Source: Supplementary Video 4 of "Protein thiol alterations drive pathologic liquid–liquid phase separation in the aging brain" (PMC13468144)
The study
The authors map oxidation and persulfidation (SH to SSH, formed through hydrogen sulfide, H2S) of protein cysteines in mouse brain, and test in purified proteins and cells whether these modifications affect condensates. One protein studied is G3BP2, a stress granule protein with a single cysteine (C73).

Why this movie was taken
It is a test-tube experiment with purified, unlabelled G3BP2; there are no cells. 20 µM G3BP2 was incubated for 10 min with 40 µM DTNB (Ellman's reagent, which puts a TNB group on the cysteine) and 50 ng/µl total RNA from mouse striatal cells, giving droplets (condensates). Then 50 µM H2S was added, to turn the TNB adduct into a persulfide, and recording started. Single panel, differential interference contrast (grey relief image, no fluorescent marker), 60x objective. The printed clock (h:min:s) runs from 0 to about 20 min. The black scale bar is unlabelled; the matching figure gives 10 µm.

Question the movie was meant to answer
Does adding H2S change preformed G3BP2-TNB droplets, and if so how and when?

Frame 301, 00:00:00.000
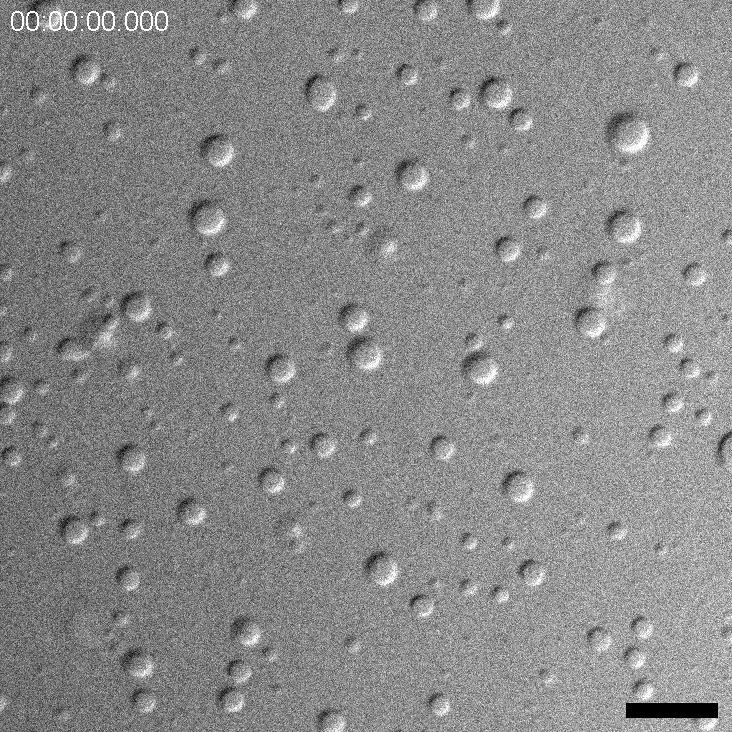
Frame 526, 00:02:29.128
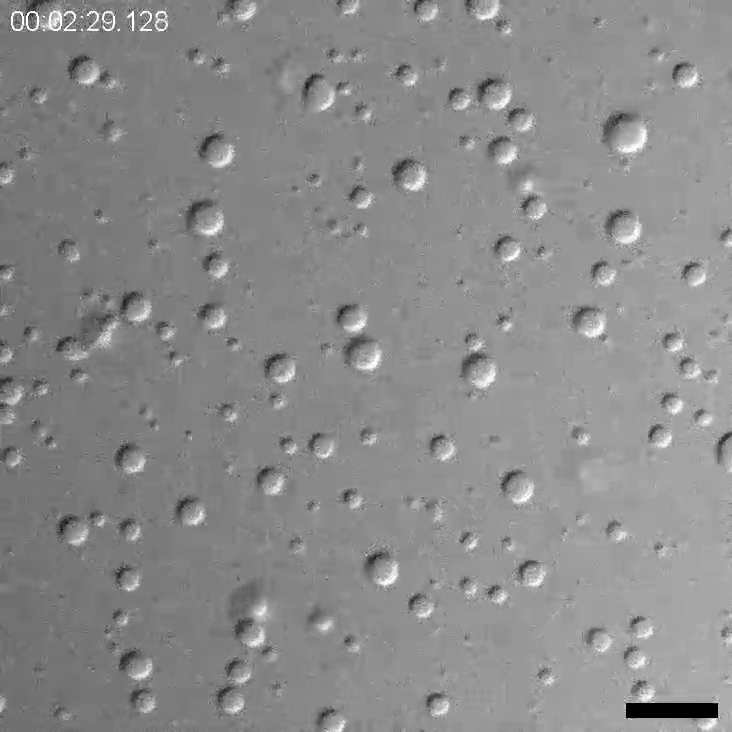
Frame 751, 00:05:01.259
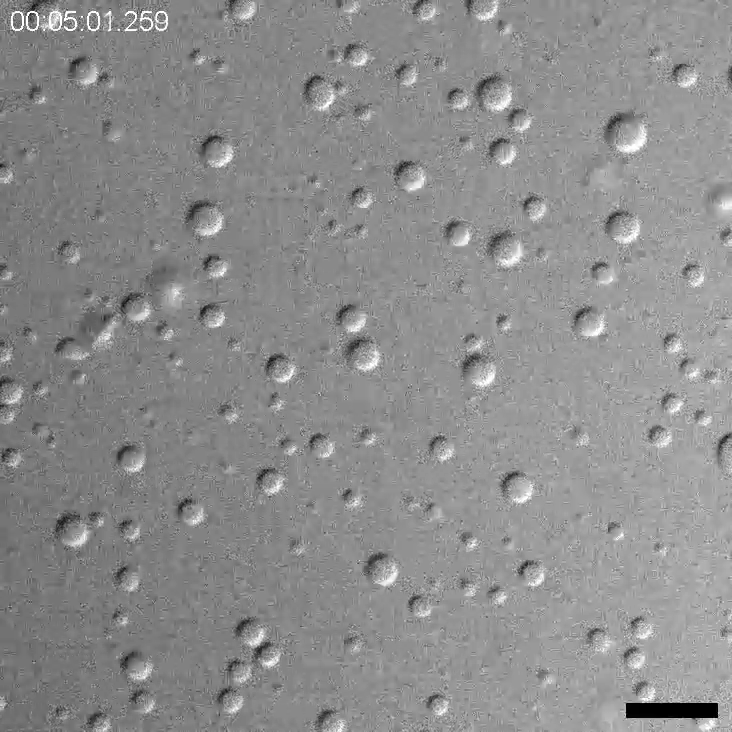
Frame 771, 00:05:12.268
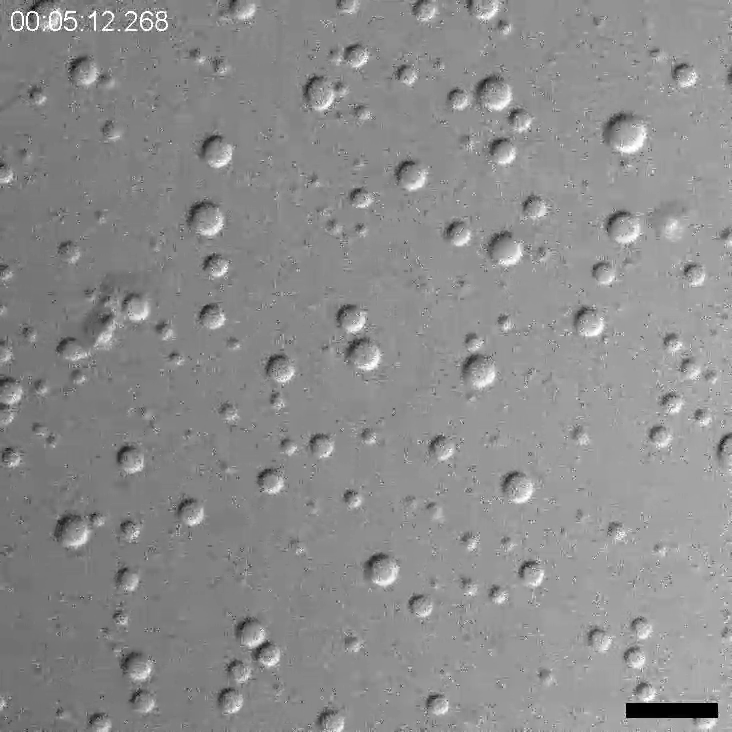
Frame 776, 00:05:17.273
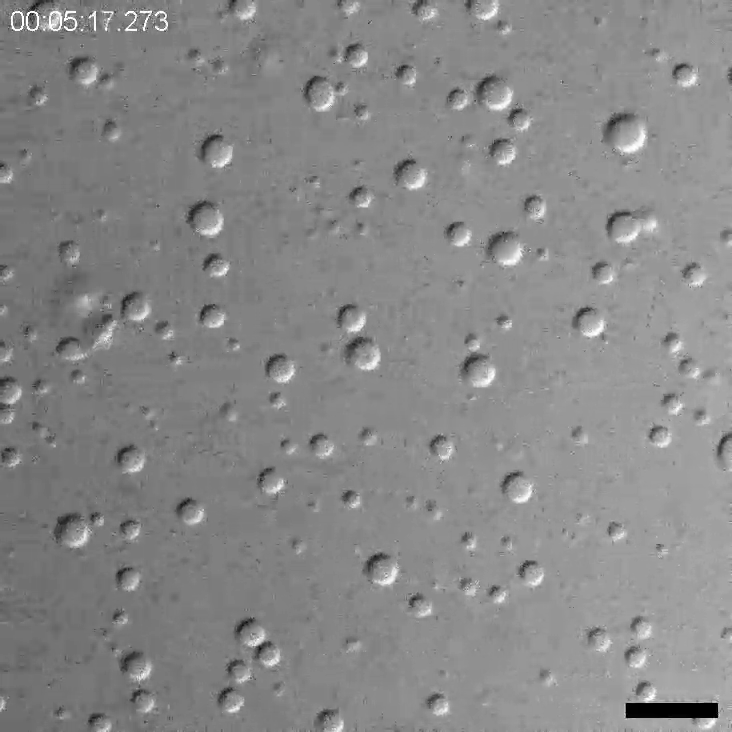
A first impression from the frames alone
A lag of about three minutes, then large and small droplets shrink together in near proportion. Seen: settled droplets keep their width to within about 1% until about 3 min. They then narrow together (about 4% at 5.5 min, 9 to 10% at 8 min, nearly 20% at 10 min), and 1 to 2 µm droplets remain traceable beside the 4 µm one. Known: H2S should cross a micrometre droplet in about a second, and loss at a fixed rate per surface area would remove the same absolute radius from every droplet, eliminating the smallest early. Inference: the droplets probably track a phase boundary that moves with a slow reaction in the whole solution, so size may read out the fraction of C73 exchanged. The lag could be leftover DTNB consuming H2S, or a threshold of exchanged dimers. Slow RNA cleavage by a contaminating RNase could give a similar time course without H2S chemistry, and the movie has no H2S-free control.

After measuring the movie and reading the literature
Protein droplets pause, then shrink together, then fade
In one recording, 36 isolated protein-RNA droplets kept nearly the same size for about three minutes after hydrogen sulfide was added, then shrank over the same minutes with small ones losing only slightly more of their width than large ones, and late on they seemed to fade more than shrink.

What cannot be tested comes first. This is one movie with no H2S-free control, so it shows how droplets dissolve, not why. The other reconstitutions are not available, and neither in-cell movie opened resolves droplets.

G3BP2 droplets carrying TNB on their cysteine were given H2S and filmed. I fitted droplets with a model that separates size from contrast; 54 of 139 detected sites passed, and 36 have a fine time course.

The first reader's pattern is real. The median radius stays within 1% until just past 3 min, after a small early rise. Detected onsets fall between 3.7 and 5.2 min without a link to size. Radius is then down 4.5% at 5.7 min, 10% at 7.7 and 17-22% near 10, and the spacing of bright and dark edges in 12 droplets agrees. The lag need not be a true delay: a smoothly accelerating curve fits as well or better.

"Near proportion" needs narrowing. In 45 droplets the radius lost rises with starting radius to a power near 0.5, between equal loss and strict proportion. Other measurements weaken this: in a wider set of 54 the intervals reach 0 at 7.7 min and 1 at 10.8, equal loss fits better at 9.3 min, and 5 of 6 fused droplets shrank more slowly than the cohort. Dissolution limited by diffusion from each droplet fits worst. A slow change of the whole solution, with an added interfacial loss, is the best reading at about 60%. Using size to read out C73 exchange is not supported.

The first reader did not mention contrast. It is steady while the first fifth of volume is lost, then falls with radius, and after 12 min falls much faster than radius, small droplets first. Edge spacing still falls 9% in that period, so this is not fading at fixed size. Simulations support the separation for larger droplets, but no focus reference or real compression was tested.

The paper's endpoint controls help: DTNB-treated droplets and reduced protein plus H2S persist for 30 min, which weakens the RNase rival without excluding it. The paper shows stills and says droplets began to dissolve on H2S addition; it plots no sizes. The nearest paper opened, on fuel-driven coacervates, already shows a plateau, common onset and shrinkage rate independent of volume. This is a new case of that kind; the intermediate size law and late fading are what is left, both from a single recording.

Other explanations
1. Mixed law, surface-limited loss plus global change: p about 0.5 fits this as well as any; ~50% that the interface contributes substantially (overlaps the best explanation). Pure equal absolute loss: ~10%; excluded by p in n=45, but not at 4.8 min (equal-loss fit intercept aside) and borderline at 7.7 min in n=54, and it fits best at 9.3.
2. Diffusion-limited dissolution of isolated droplets: expected p=-1, worst fit at each time; <3%.
3. Slow RNA cleavage by a contaminating RNase: also gives a global time course. DTNB-treated droplets and reduced G3BP2 + H2S persist at 30 min (ED Fig. 9d), but those were Cy3-labelled, 10 uM and endpoint only; ~8%.
4. Lag from leftover DTNB consuming H2S: 20 uM excess by stoichiometry; no rate constant found in papers opened; ~25%.
5. Lag as threshold (distance to the phase boundary) or slow exchange of C73: ~45%; the smooth acceleration needs no true lag.
6. Lag as growth from settling material balancing early loss, or H2S mixing: ~25%; the fitted radius first rises 1.4%.
7. Artefact. Shrinkage <5% (two methods, simulation). Late fade ~25%: no focus reference was tested, compression erases faint detail, the fitted R creeps up (0.674 to 0.683) as contrast vanishes, and blur sets a floor on edge spacing. Small-first fading argues against uniform focus loss but could also arise from size-R coupling in the fit.

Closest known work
Nearest: PMC9400878 (opened). Fuel-driven peptide coacervates tracked singly in microfluidics: stable from 2 to 10 min, then decay at roughly the same time point, with a shrinkage rate constant independent of volume and equal to the hydrolysis constant of the activated species. Same: plateau, common onset, near-proportional loss. Differs: synthetic peptide, three droplets in the decay phase, exponential rather than accelerating. Left as new: this protein and chemistry, an intermediate size exponent in 45 droplets, and the late fading.
PMC11733949 (opened): bulk condensate volume falls toward the critical point, sometimes after swelling; salt series, not single-droplet kinetics.
PMC10907372 (opened): DNA nanostar droplets; theory distinguishes surface-driven dissolution (shrinking with shape kept) from volume-driven (blurring).
PMC11403603 (opened): cysteine disulfides tune peptide condensates; no such kinetics in passages read.
PMC6406583 (opened): H2S reacts with disulfides including DTNB more slowly than thiols do; no rate constant in passages returned.
PMC12291466, PMC8217494: openings only.

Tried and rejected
Strict proportional loss as the whole law (excluded in n=45 at all four times; not excluded at 10.8 min in n=54). Equal absolute loss as the whole law (excluded in n=45; borderline at 7.7 min in n=54, and the better one-parameter fit at 9.3). Isolated diffusion-limited loss. A consistent position or crowding effect. A sharp lag as the only description. In-cell movies as replicates. A published H2S + DTNB rate constant to test the scavenger idea (three searches, one paper opened, none found). Size as a direct readout of C73 exchange (not supported: loss accelerates, yield measured separately). Not run: focus reference for the late fade, per-droplet count of fading, simulation with real video compression (only small Gaussian noise, one draw per setting).

